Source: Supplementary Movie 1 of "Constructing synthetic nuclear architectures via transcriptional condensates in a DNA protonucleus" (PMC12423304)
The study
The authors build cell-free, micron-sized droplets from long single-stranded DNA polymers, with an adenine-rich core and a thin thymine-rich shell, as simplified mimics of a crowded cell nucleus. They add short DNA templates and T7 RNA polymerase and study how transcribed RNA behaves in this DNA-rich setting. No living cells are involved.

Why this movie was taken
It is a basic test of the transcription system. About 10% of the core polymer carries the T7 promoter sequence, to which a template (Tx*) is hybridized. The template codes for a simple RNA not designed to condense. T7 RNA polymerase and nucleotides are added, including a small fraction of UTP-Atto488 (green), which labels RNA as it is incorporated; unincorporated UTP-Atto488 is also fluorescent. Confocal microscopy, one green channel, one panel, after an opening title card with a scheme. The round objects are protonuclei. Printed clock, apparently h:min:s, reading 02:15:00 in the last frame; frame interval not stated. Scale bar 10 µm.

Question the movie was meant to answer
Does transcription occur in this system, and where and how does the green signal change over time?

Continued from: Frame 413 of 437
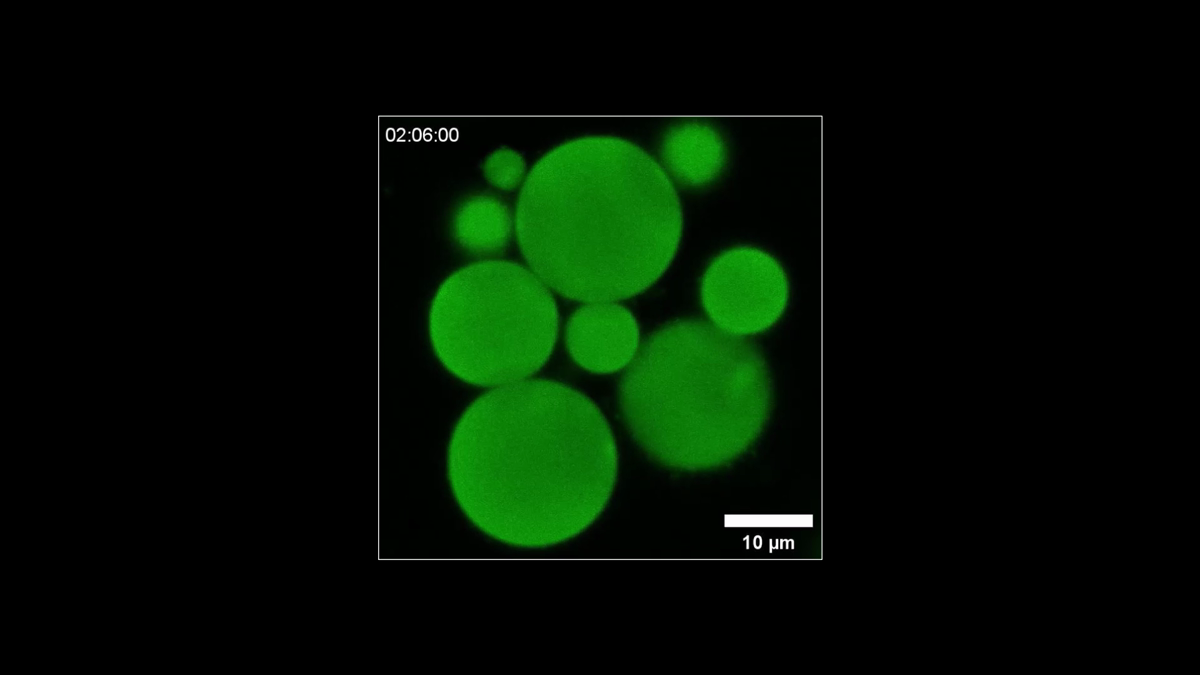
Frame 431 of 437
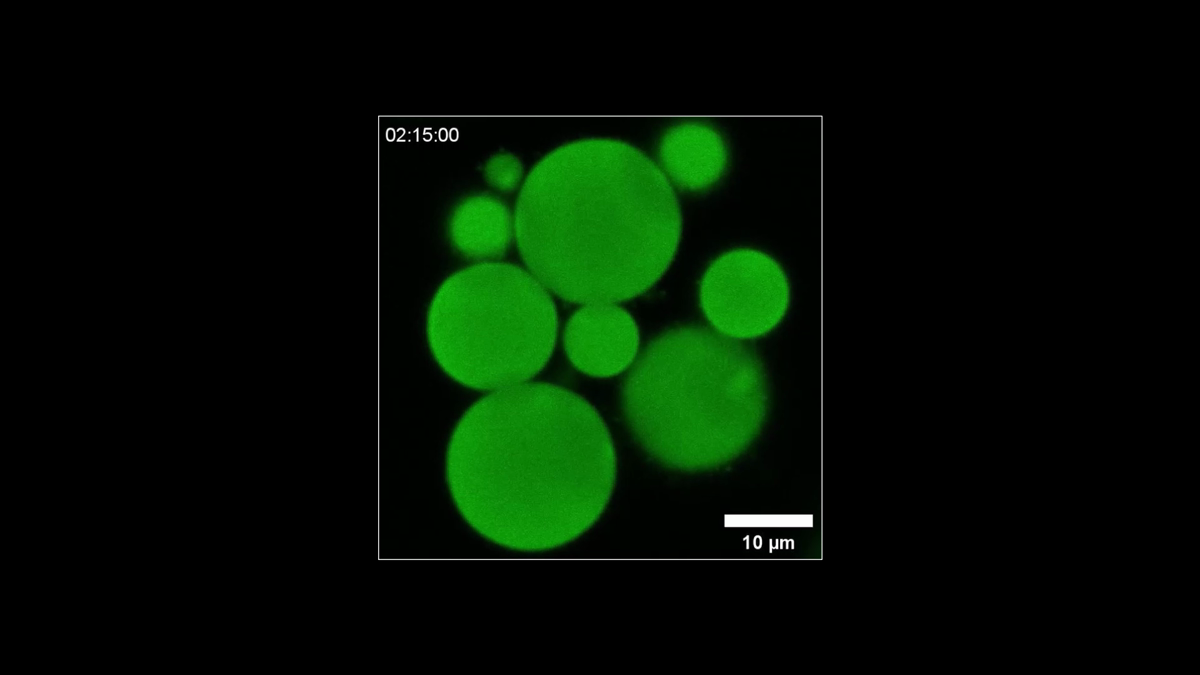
The protonuclei end the recording still gaining labelled RNA. Brightness wavers as the focal plane moves, but comparing matching planes leaves a rise of about 3% in six minutes in large and small droplets alike. T7 RNA polymerase is probably still working, somewhat more slowly than in the first hour and a half, and no plateau has been reached. The upper and lower large ones keep their width, near 19 µm, and droplet centres move apart by less than 1%, so any further swelling is slight.

The patch in the right-hand protonucleus sharpens, softens and sharpens again as its cross-section narrows, widens and narrows. A feature that follows the focal plane this way is probably a fixed structure lying off the plane, RNA-rich or otherwise, and not a condensate forming over time.

Overall, the label rose almost steadily for more than two hours, first at the edge and then throughout, at similar rates in droplets of different size. This supports transcription inside the protonuclei with much of the product staying there; the dark surroundings cannot show how much diluted RNA escaped. The movie alone cannot separate inward enzyme entry from inward RNA spread, or fully exclude slow dye binding without an enzyme-free control.

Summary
The protonucleus holds T7 promoters and the hybridized template Tx* in its DNA core. T7 RNA polymerase and nucleotides enter from outside, and labelled uridine makes new RNA fluorescent. At 0:00 the large protonuclei had only a faint rim around dark cores. For about ten minutes only the edge gained label while the largest cores stayed dark; the centres then began to rise, and from about 25 minutes they brightened as fast as the edges. In the upper and lower large ones the centre reached about a third of the edge signal at 24 minutes, half at 39, 70% at 1:07, just over 80% at 1:33 and over 90% at 2:15. The rise was nearly linear until about 1:45, then somewhat slower, with no plateau by the end.

The sequence fits repeated transcription that starts late in the core and then runs at similar rates at all depths and in droplets of different size. The label stayed concentrated inside. The protonuclei touched without fusing and swelled slowly. Repeated focal shifts explain many other apparent changes in size and brightness.

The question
Partly answered. The movie strongly supports transcription: label rises inside the protonuclei for more than two hours, far longer than free nucleotide should need to equilibrate. Frame 153 shows the rim-only start, 208 the inward gradient, 237 and 294 the cores rising in step with the edges, 346 the more even filling, and 401 to 431 the continuing rise.

Without controls lacking enzyme or template, slow dye binding to DNA isn't excluded. Nor is the edge-first signal proof of edge-first synthesis. Dark surroundings do not prove retention: free UTP-Atto488 there is invisible at this display setting, and in the paper's Movie 3 another labelled RNA leaves its protonucleus without visibly brightening the solution. Strong enrichment is clear; complete retention is not.

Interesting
1. The largest cores start about ten minutes late, but then gain label as fast as the edge, and droplets of about 7 to 18 µm brighten at rates within about 10% of one another between 40 and 67 minutes. Polymerase entry, slowed by binding to DNA and largely complete within half an hour, would explain this; steady inward diffusion of RNA from an outer zone could also keep a constant gap, but supply through the surface should favour small droplets. I'm confident of the pattern, not its cause. Labelled polymerase, added before nucleotides in one sample, and photobleaching of RNA at the edge would separate them.

2. The upper and lower protonuclei widen by about 11 to 13% over the movie, and the spacing between droplet centres grows by 13 to 14%, smoothly through every focal shift. If isotropic, the widening means roughly 40% more volume, perhaps from water drawn in by RNA and its counterions. Confidence in swelling is fairly high, in its cause low. Z-stacks with a separate DNA label, with and without enzyme, would test it.

3. The right-hand protonucleus shows a brighter patch that sharpens with focal plane. It could be an RNA-rich or DNA-dense spot, or a neighbour above or below. Confidence is low that it is internal. Z-stacks with DNA and RNA labels, then RNase, would tell.

